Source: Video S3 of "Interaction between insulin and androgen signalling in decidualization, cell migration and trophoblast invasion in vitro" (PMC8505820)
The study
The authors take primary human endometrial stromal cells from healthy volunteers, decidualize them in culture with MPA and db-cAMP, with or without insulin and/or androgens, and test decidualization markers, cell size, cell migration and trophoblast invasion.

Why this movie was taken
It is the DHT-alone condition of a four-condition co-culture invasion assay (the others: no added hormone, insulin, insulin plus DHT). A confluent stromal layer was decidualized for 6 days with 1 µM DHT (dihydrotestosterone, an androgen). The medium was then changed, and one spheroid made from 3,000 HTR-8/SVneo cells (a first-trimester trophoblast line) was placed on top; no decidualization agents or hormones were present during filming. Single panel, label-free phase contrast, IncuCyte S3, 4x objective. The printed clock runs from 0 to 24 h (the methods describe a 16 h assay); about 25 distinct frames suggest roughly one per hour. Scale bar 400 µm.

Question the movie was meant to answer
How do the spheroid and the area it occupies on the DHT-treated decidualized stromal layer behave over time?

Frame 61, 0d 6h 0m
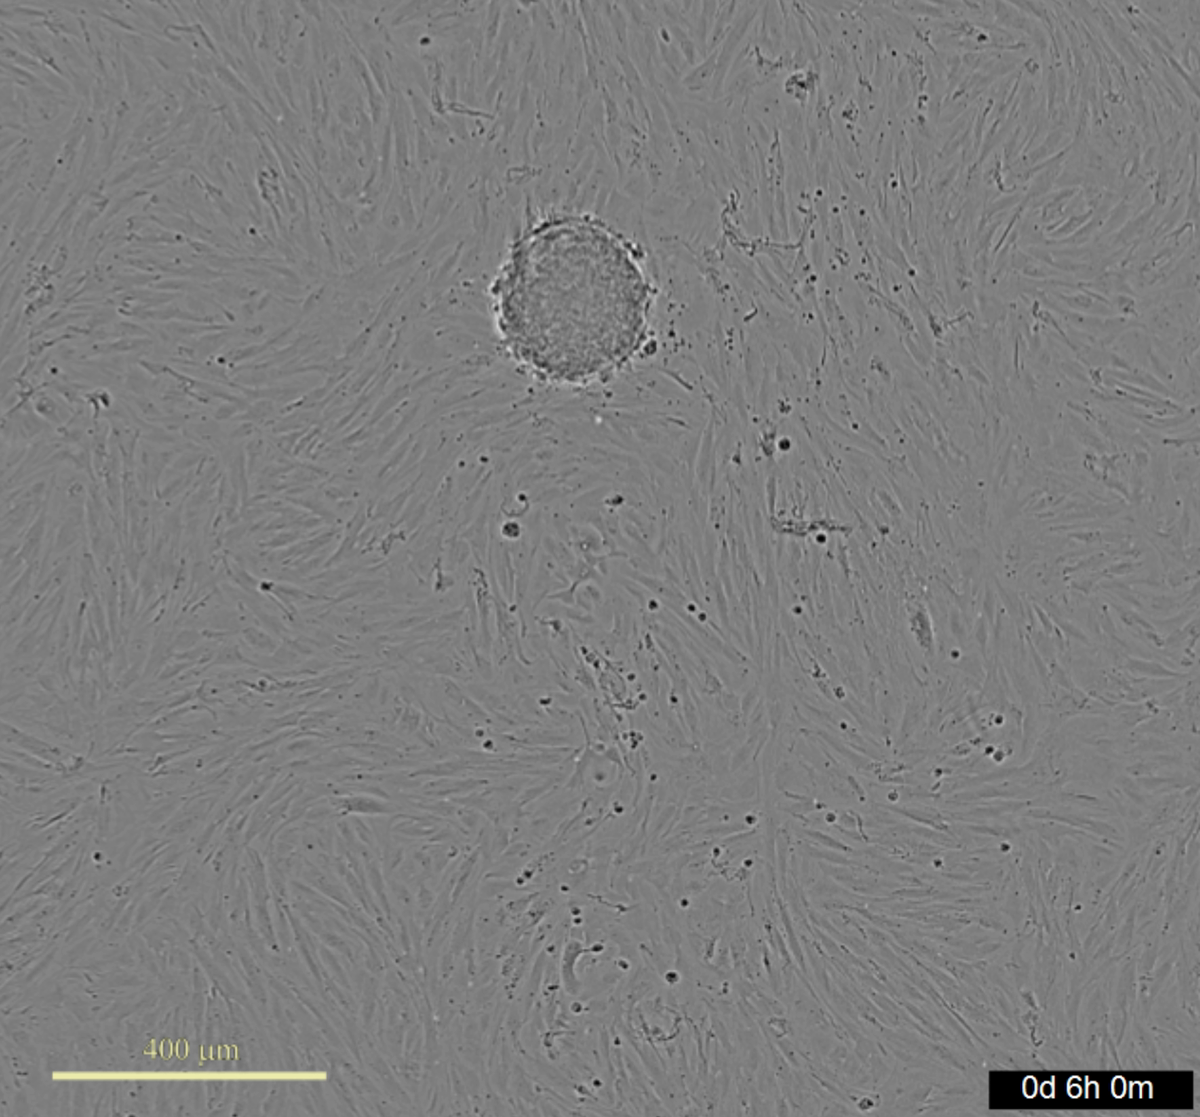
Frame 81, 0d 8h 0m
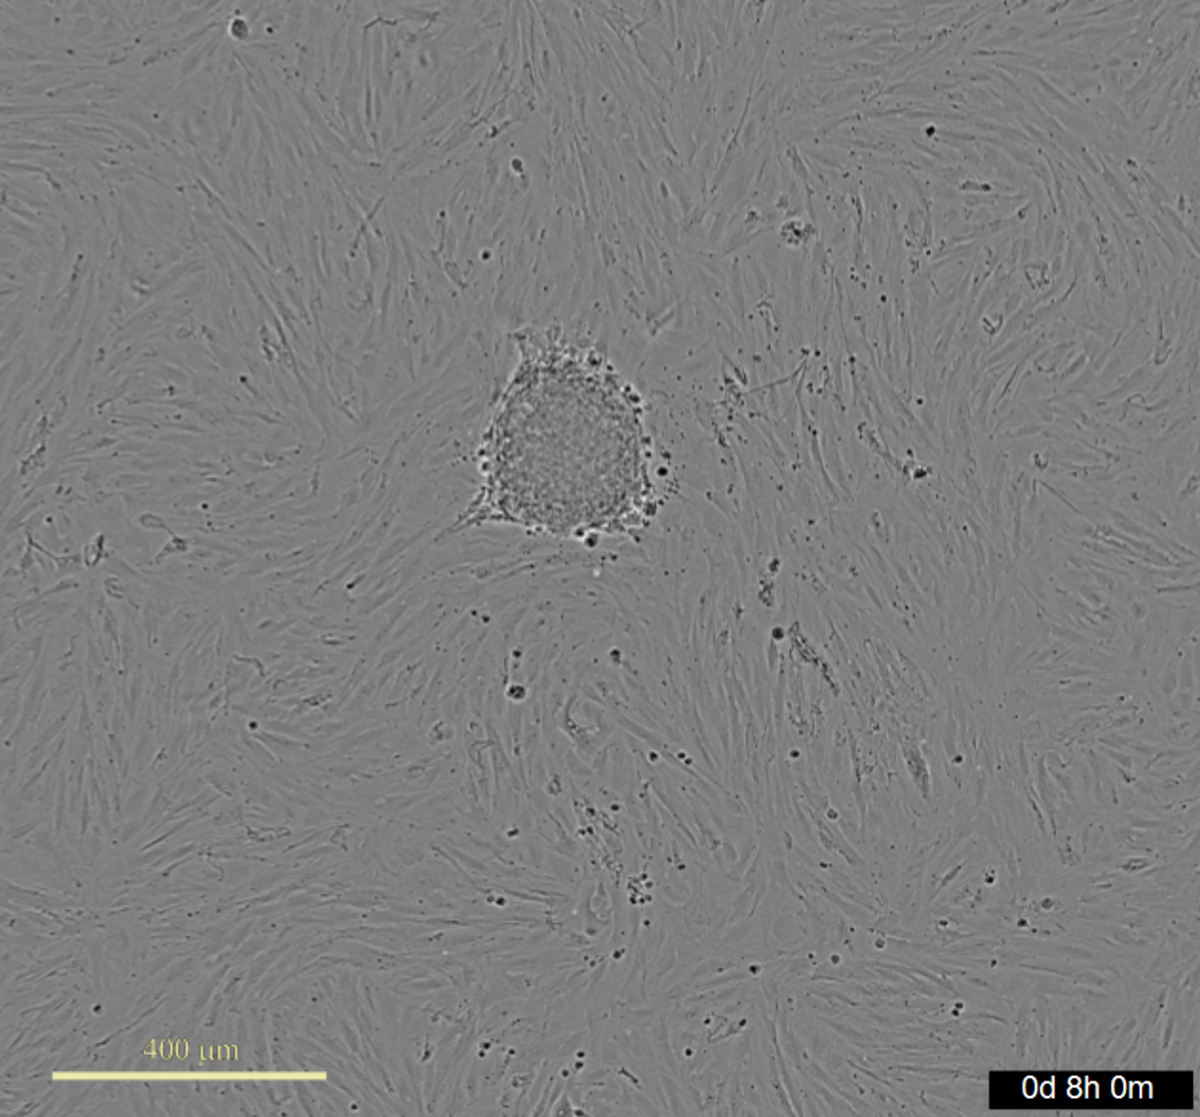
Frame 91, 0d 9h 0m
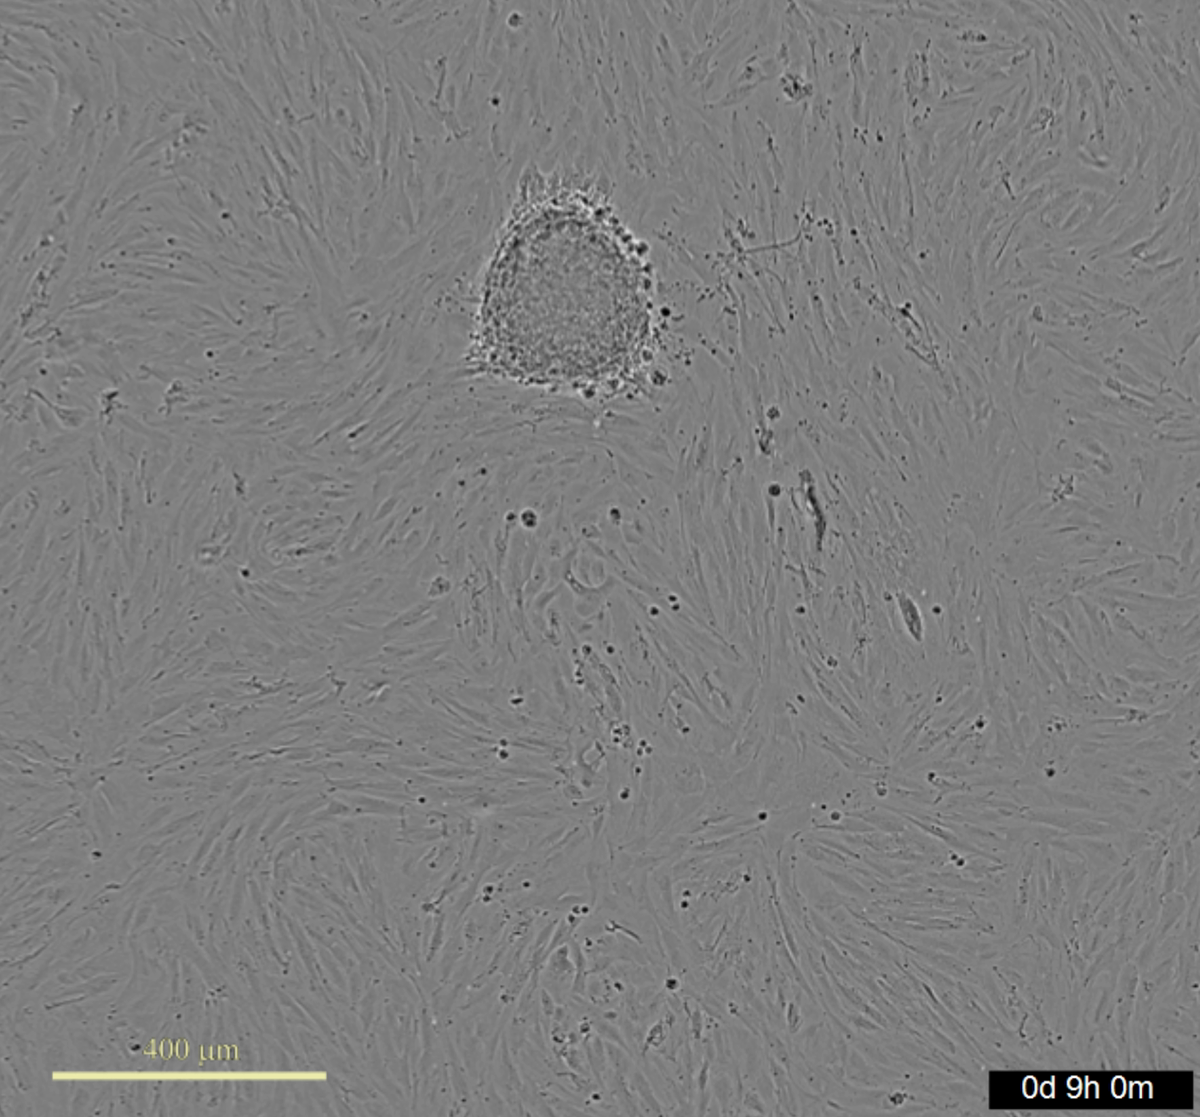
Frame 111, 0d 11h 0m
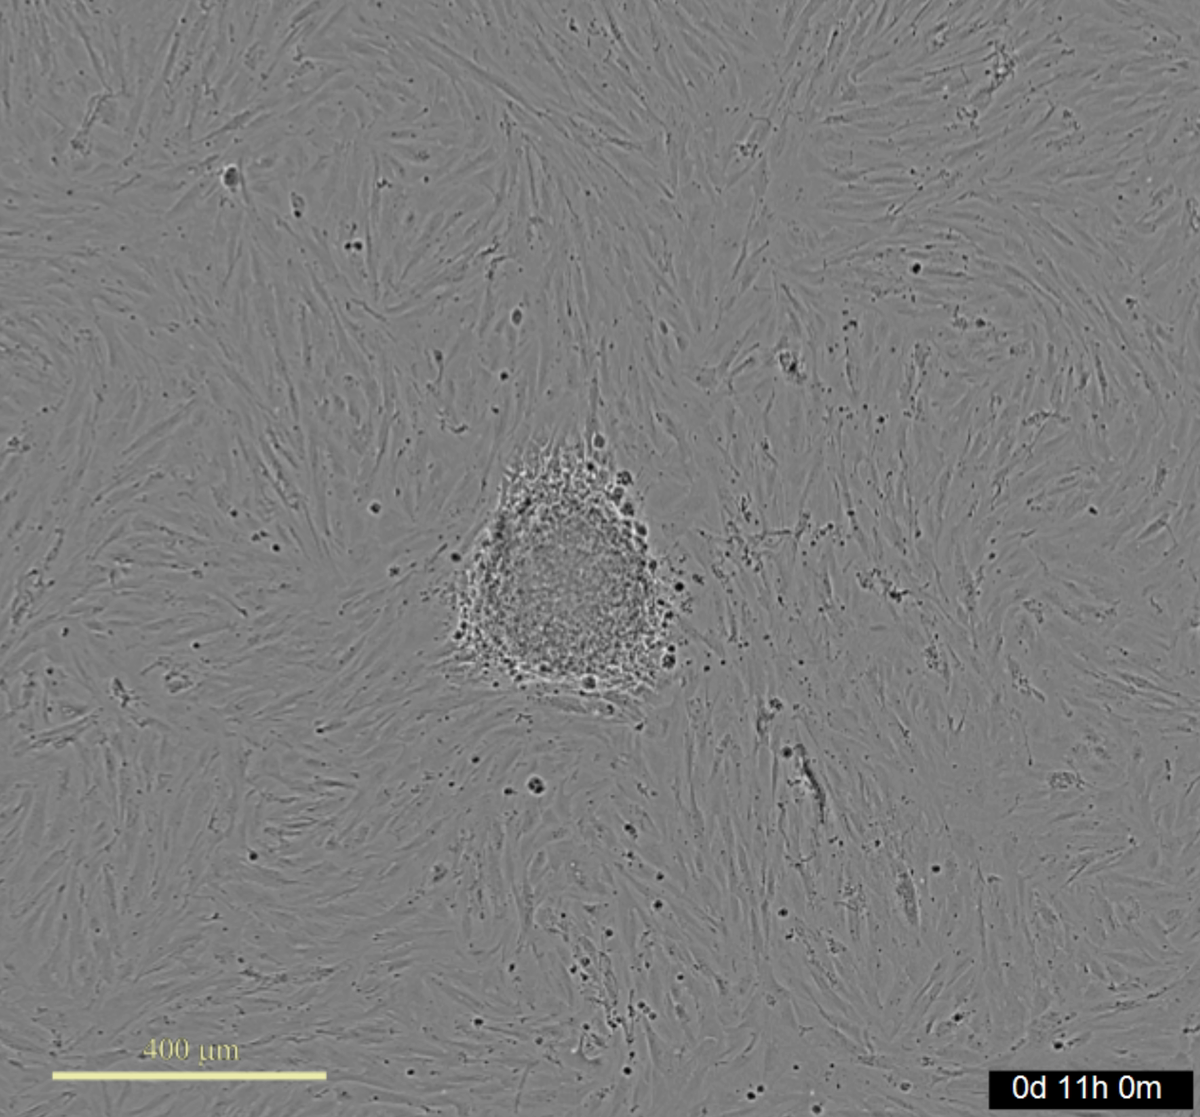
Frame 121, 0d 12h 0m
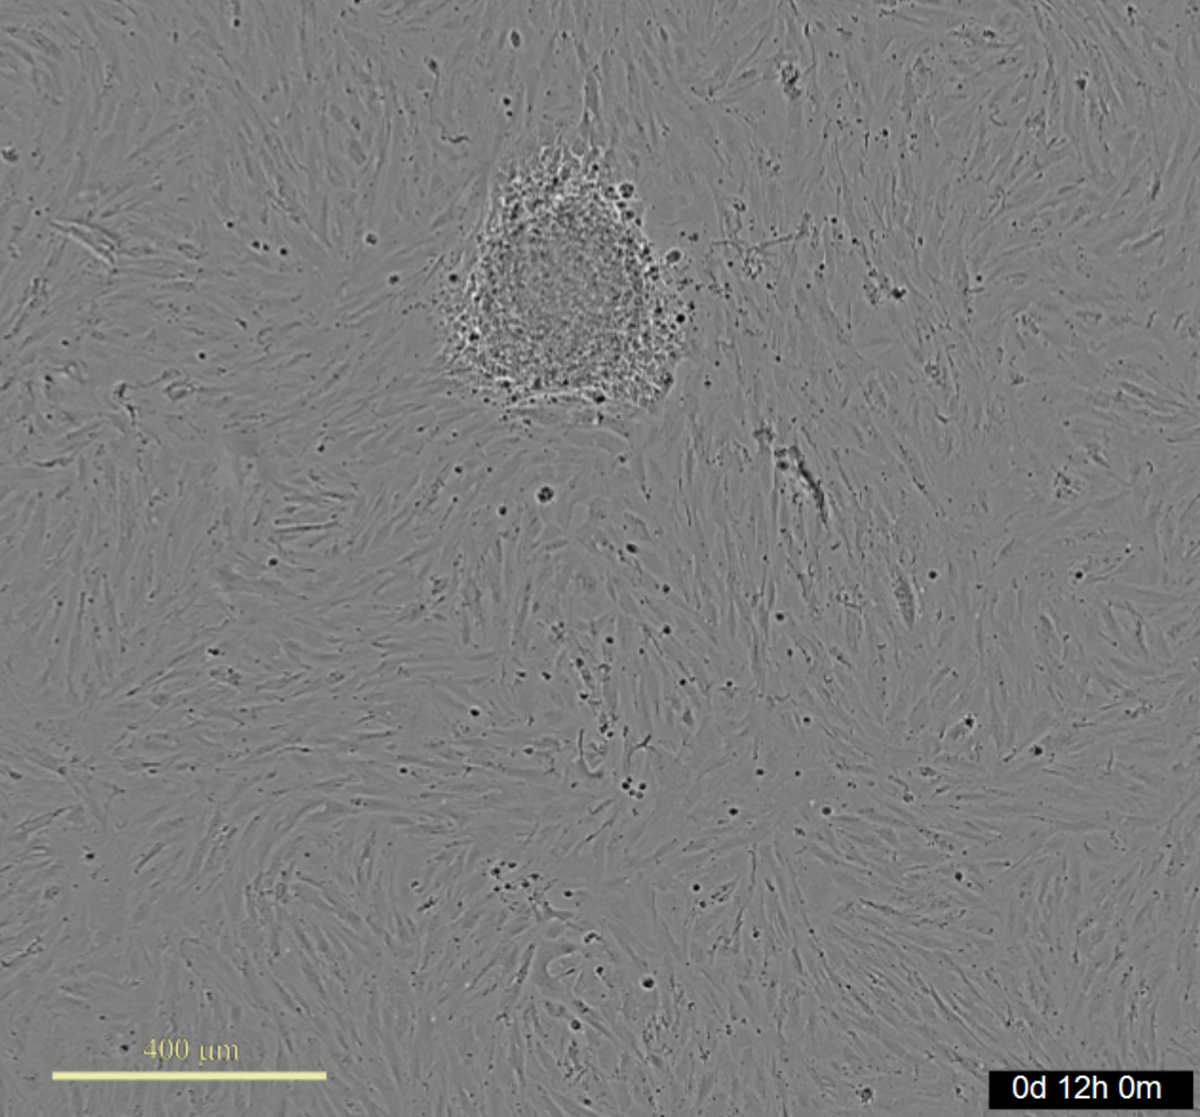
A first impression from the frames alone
The round spheroid becomes a three-cornered mound, possibly copying a three-way junction in stromal alignment. Seen: outgrowth leaves first at the top, then the lower left, then the lower right. The sides between lag, especially the lower edge against arching tangential stroma, so a round ball becomes nearly triangular by about 13 h. The stroma runs roughly outward at these corners and more nearly along the edges between them. Inference: this resembles a three-armed (-1/2 type) defect in an aligned cell sheet, so stromal topology could set the outgrowth pattern. Known from other work: such defects in aligned cell layers can differ in cell density and stress, so the site might also favour anchorage. The notes treat guidance edge by edge and do not propose one defect as the template. The defect itself has not been measured, and this is one spheroid.

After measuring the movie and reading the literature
Spreading trophoblasts follow stromal alignment into a triangle
In two of four filmed wells a round ball of placental cells spread into a triangle, with corners along the three directions in which the stromal cells were already aligned before it arrived.

Two of four filmed wells show the finding: a round trophoblast spheroid becomes a triangle whose corners follow stromal alignment that was there first. The cause was not tested.

In the DHT well the spheroid is round until about 5 h. Cells leave first at the top, then at the lower left and lower right, whose order cannot be told. By 9 h the corners lie 117-130 px from the centre and the sides 93-103 px. The triangle is clearest at 9-11 h; at 13 h debris distorts the outline.

The decisive comparison uses a vacant site. At 0 h the spheroid was elsewhere, so the stroma it later covered can be read undisturbed. Its cells already pointed outward in three directions, at 94-95° modulo 120°; corners later appeared at 83-92°. The insulin well, also vacant at 0 h, repeats this: 17-18° predicted, 9-15° observed, with a plain triangle by eye. Keeping every hour from 6 to 18 and five choices of ring, the two wells together give p = 0.002-0.004 against random rotation. All four wells give p = 0.0003-0.003, and 0.004-0.02 without insulin.

Several results narrow the claim. The insulin spheroid sits on a three-armed defect core (35 px away), but the DHT core is about 170 µm to one side. The control well has the same winding as DHT on wide rings and makes no matched triangle, so the defect label does not predict shape. The strength of three-armed radial alignment does separate the wells: 0.86 and 0.59 in the triangular ones, 0.20 and 0.30 in the others. The control outline also has a three-fold component of similar size to DHT's, out of step with its stroma, where debris lies. Control and insulin + DHT alone agree only weakly (p = 0.02-0.07), and each well alone is modest. The suggestion that defects favour anchorage has no support: such rings are common.

What is seen is a match of directions, stroma first. Guidance along radial cells, a barrier of tangential cells and stromal flow remain untested alternatives. The missing tests are more wells per condition and stroma patterned with defined or no defects; neither can be run here.

The source paper measured area only. Figure 3 shows cornered outlines without comment, and Table S3 lists area fold changes. The nearest paper opened, on cancer spheroids over mesothelium, links defects to clearance rate; the passages read do not link orientation to outline shape. What is left as new is that link, in two wells.

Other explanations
(a) Outgrowth reorients the stroma, which then appears matched. For: stromal cells lie along the straight edges later. Against: field read on vacant stroma at 0 h in 2 wells. 5% as the origin; later reinforcement is possible.
(b) Intrinsic spheroid asymmetry or chance breakouts. For: 2 triangular wells only; the control outline has a three-fold component that does not follow its stroma. Against: round at 3-5 h; both corner phases match. 15%.
(c) Debris, segmentation or stage-jump artefact. For: debris makes false lobes (DHT 13 h, control 8-9 h). Against: triangles are plain by eye in 2 wells. 5%.
(d) Mechanism, all untested here: guidance along radial stromal cells; tangential cells acting as a barrier; stromal flow or density differences opening space. The movie cannot separate them.
(e) Hormone effect. One movie per condition, so untested; seen in DHT and insulin wells.

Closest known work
PMC8337086 (opened) is nearest: ovarian cancer spheroids on an aligned mesothelial layer with ±1/2 defects. SAME: host-layer topology affects spreading of a spheroid on top. DIFFERENT: it reports clearance RATE (lower at +1/2 and about two-fold lower on the legs of -1/2); the passages read do not relate outline shape or corner direction to orientation. Left as new: corner directions of the outline predicted from orientation before arrival, in trophoblast on decidual stroma, 2 wells.
PMC12110144 (opened by key word): endometriosis spheroids clear mesothelium; no match for alignment or orientation.
Abstracts only: PMC10431708, fibroblast tracks steer cancer cells; PMC11393902, fibroblasts encircle cancer stem cell clusters in nematic order, the reverse influence; PMC10372565, fibroblasts on ±1 defects without a spheroid. Trophoblast searches found no abstract on stromal orientation guiding outgrowth; searching covered open titles and abstracts only.

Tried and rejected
Early segmentations swallowed debris and were replaced. A tight outline method gave null or negative correlations at 7-13 h (DHT -0.35 to 0.16; insulin -0.47 to 0.25), because the quiet spheroid interior fell below threshold; rejected since it also missed the plainly visible insulin triangle, though at 14-16 h it agreed (DHT 0.53-0.61; insulin 0.64-0.68 at 15-16 h). Defect proximity rejected as evidence: 11-21 defects of each sign in the field at fine and coarse smoothing (9 -1/2 at coarse). Cross-well swaps are not specific: the DHT outline at 8-12 h correlates with the control well's field as well (0.44-0.70). Control: negative at 8-9 h (-0.41, -0.42), about 0 at 10-11 h, 0.18-0.52 later; insulin + DHT: 0.13-0.51, mainly two-fold outline. Insulin + DHT has winding +1/2 beneath it at fine smoothing, 0 at coarse. Rotation and placement tests treat smooth curves on one field per well, so p values are approximate.

